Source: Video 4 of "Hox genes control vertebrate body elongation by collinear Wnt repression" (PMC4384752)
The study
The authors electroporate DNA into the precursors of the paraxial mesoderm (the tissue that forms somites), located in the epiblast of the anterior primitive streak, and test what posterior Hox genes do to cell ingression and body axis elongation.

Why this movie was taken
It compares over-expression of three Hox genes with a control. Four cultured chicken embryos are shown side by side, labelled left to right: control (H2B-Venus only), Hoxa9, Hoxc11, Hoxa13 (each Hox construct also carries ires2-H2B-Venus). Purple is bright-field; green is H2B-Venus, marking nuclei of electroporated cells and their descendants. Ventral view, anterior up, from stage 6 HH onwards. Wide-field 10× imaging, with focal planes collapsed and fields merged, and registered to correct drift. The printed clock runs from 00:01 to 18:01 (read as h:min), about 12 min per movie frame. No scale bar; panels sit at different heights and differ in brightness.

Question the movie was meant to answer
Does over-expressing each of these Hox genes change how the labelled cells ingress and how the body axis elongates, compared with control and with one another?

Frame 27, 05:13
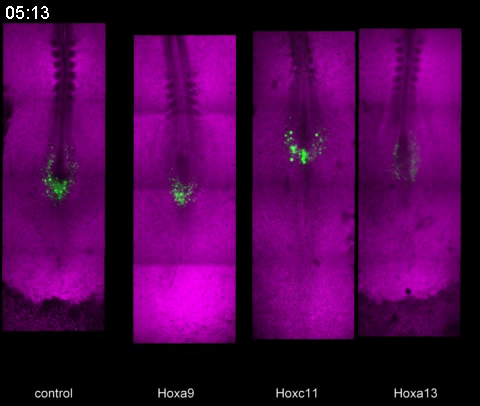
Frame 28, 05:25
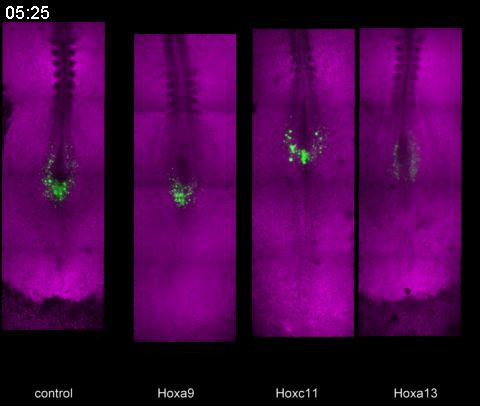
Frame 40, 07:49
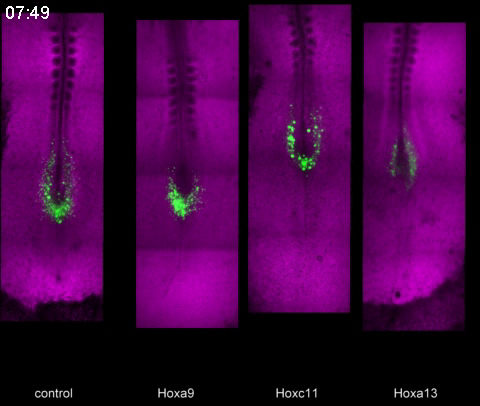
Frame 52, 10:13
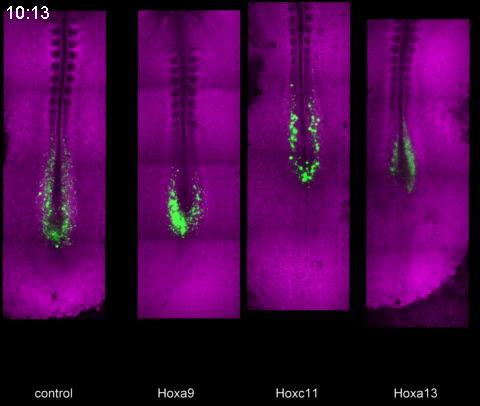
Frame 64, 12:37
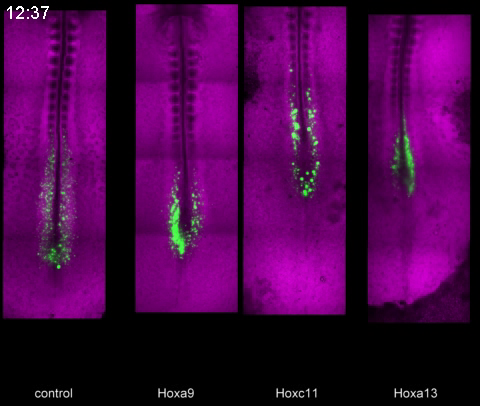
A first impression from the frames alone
Hoxa13 label closes from an open teardrop into stripes hugging the axis, as a closing neural plate might. Frames: two rows around an unlabelled centre form a teardrop with a forward apex (05:13 to 10:13). They then narrow into a tapering pair against the axis, instead of forming the control's broad scatter of single nuclei. Established: the open posterior neural plate has a similar outline and narrows as the neural folds rise and close. Inference: some Hoxa13 cells may have stayed in the epiblast beside the streak and been carried into neural tissue, rather than ingressing as mesoderm. Converging medial presomitic mesoderm or a different electroporation site would look similar in collapsed planes.

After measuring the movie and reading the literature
Hoxa13 cells close into lines beside axis
In one chick embryo made to over-express Hoxa13, the labelled cells close from an open teardrop into two thin lines against the body axis, and the front of the right-hand line drifts to the edge of the neural tube, but the movie cannot show whether those cells are neural or mesoderm.

Which tissue these cells are in cannot be tested from the movie, and the paper's own Sox2 test, on other embryos, went against a neural fate.

The pattern itself is real, in 1 of 1 Hoxa13-alone embryo. Control cells leave the surface layer and spread through the presomitic mesoderm (PSM) as a U that becomes two broad bands. In the Hoxa13 embryo two arms flank an unlabelled centre at 05:13 and close steadily. Median label width falls from 24.5 to 14 px, against 30 to 28 px in the control, though Hoxc11 also narrows, from 31 to 20 px. The arms' separation falls from 17 to 9 px. The apex belongs to one arm: the right one reaches 10-19 rows further forward and is 2.5 to 4.3 times brighter.

The front of that arm moves from 9.6 to 2.6 px from the axis and is a thin line at the bright slit edging the neural tube. By the front-end measure, 0 of 12 other panels comes nearer than 4 px. A second measure is less kind: slightly behind its front, the control's left arm also peaks 3-5 px out, probably through an axis error of about 2 px. Absolute distance is therefore weak evidence; the inward drift and thinness remain.

Retention in the epiblast is the paper's own result: at 5 h most Hoxa13 cells have not ingressed. Being carried into neural tissue is inference. Fig 4J shows thin Hoxa13 lines flanking the Sox2-stained tube, most simply medial mesoderm, and Fig 9A a narrow Hoxa13 stripe beside the axis. The end state is thus in print; its closure is not described in the passages I read. Figs 6-8 and 10 were not opened.

Some later work keeps the neural reading alive: in quail, Brachyury knock-down sends progenitors into the neural tube without raising Sox2, and Hoxa13 lowers T. But normal anterior-streak epiblast also makes neural cells, so a one-sided electroporation could give the same line without a Hox effect.

There is no replicate: the Hoxa13 panel of Video 6 is the same embryo. Hoxa13+T shows a dense coherent stripe at PSM distance, so density proves nothing.

My judgement: medial PSM about 55%, some neural contribution about 30%, imaging geometry about 15%. Late transverse sections with laminin, Sox2 and Tbx6, and a co-electroporated control colour, would settle it.

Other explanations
1) Retained epiblast carried into the lateral neural tube (the first reader's idea), about 30%. For: most Hoxa13 cells are still in the epiblast at 5 h (non-ingressed/ingressed about 2.1 against 0.6, Fig 4F-H); the front moves from 9.6 to 2.6 px and is a thin line reaching formed-somite level without filling somites; Hoxa13 lowers T to about 0.6 (Fig 9D) and Bra knock-down in quail enriches cells in the neural tube without raising Sox2. Against: no Sox2 up-regulation; Fig 4J; collapsed depth; n=1; overlap with the control's left arm in one of two position tests.

2) Tilt, parallax or stitching, about 15%. For: slanted, asymmetric embryo, and axis error of about 2 px is plausible, as large as the effect late on. Against: narrowing is gradual over 60 frames and in Hoxa13 the brightfield minimum stays at the fitted axis.

3) One-sided or slightly anterior electroporation, a contributor to either tissue reading rather than exclusive. For: 2.5-4.3-fold right/left asymmetry; the paper says slight misplacement labels the neural tube; normal anterior-streak epiblast gives neural as well as mesodermal clones. It cannot be tested because no co-electroporated control colour was used in this movie.

Saturation is excluded (0%); bleaching would dim the label, yet it brightens.

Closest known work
Nearest: PMC4384752, the source (opened, checks and figures): same gene, retention in the epiblast, thin lines along the tube in Fig 4J, neural entry rejected. Left as new: only the time course of closure and the inward drift of one arm, in one embryo.

PMC8492064 (opened by passages): quail; Bra morpholino or Sox2 over-expression moves progenitors into the neural tube, checked on sections; Bra-Mo did not raise Sox2. Same kind of outcome as the neural reading; no Hox over-expression.

PMC8260230 (opened by passages): chick; normal anterior-streak epiblast clones give both neural tube and paraxial mesoderm. No Hox13 over-expression; it supports the targeting rival.

PMC10968745 and PMC3484059 were seen only as search results. No paper was found reporting Hoxa13 cells carried into the neural plate.

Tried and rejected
Nuclear texture as a depth cue: rejected, dense label in other embryos is equally smooth. Video 6 as a replicate: rejected, same embryo. Axis tracing through the label failed for the control in a check, for Hoxa9 (f40-64) and Hoxc11 (f40) in a check, and for some Hoxa13 frames (f70, f76); replaced by extrapolating from ahead of the label, which itself seems about 2 px off in the control. Peak separation for mutH invalid. The printout of a check was cut off before the Video 7 and 8 panels, so those rest on a check alone (one late frame each). Brightfield under dense label not trusted. Narrowing as a Hoxa13-specific sign: rejected, Hoxc11 narrows too. Single cells were not tracked relative to somites.

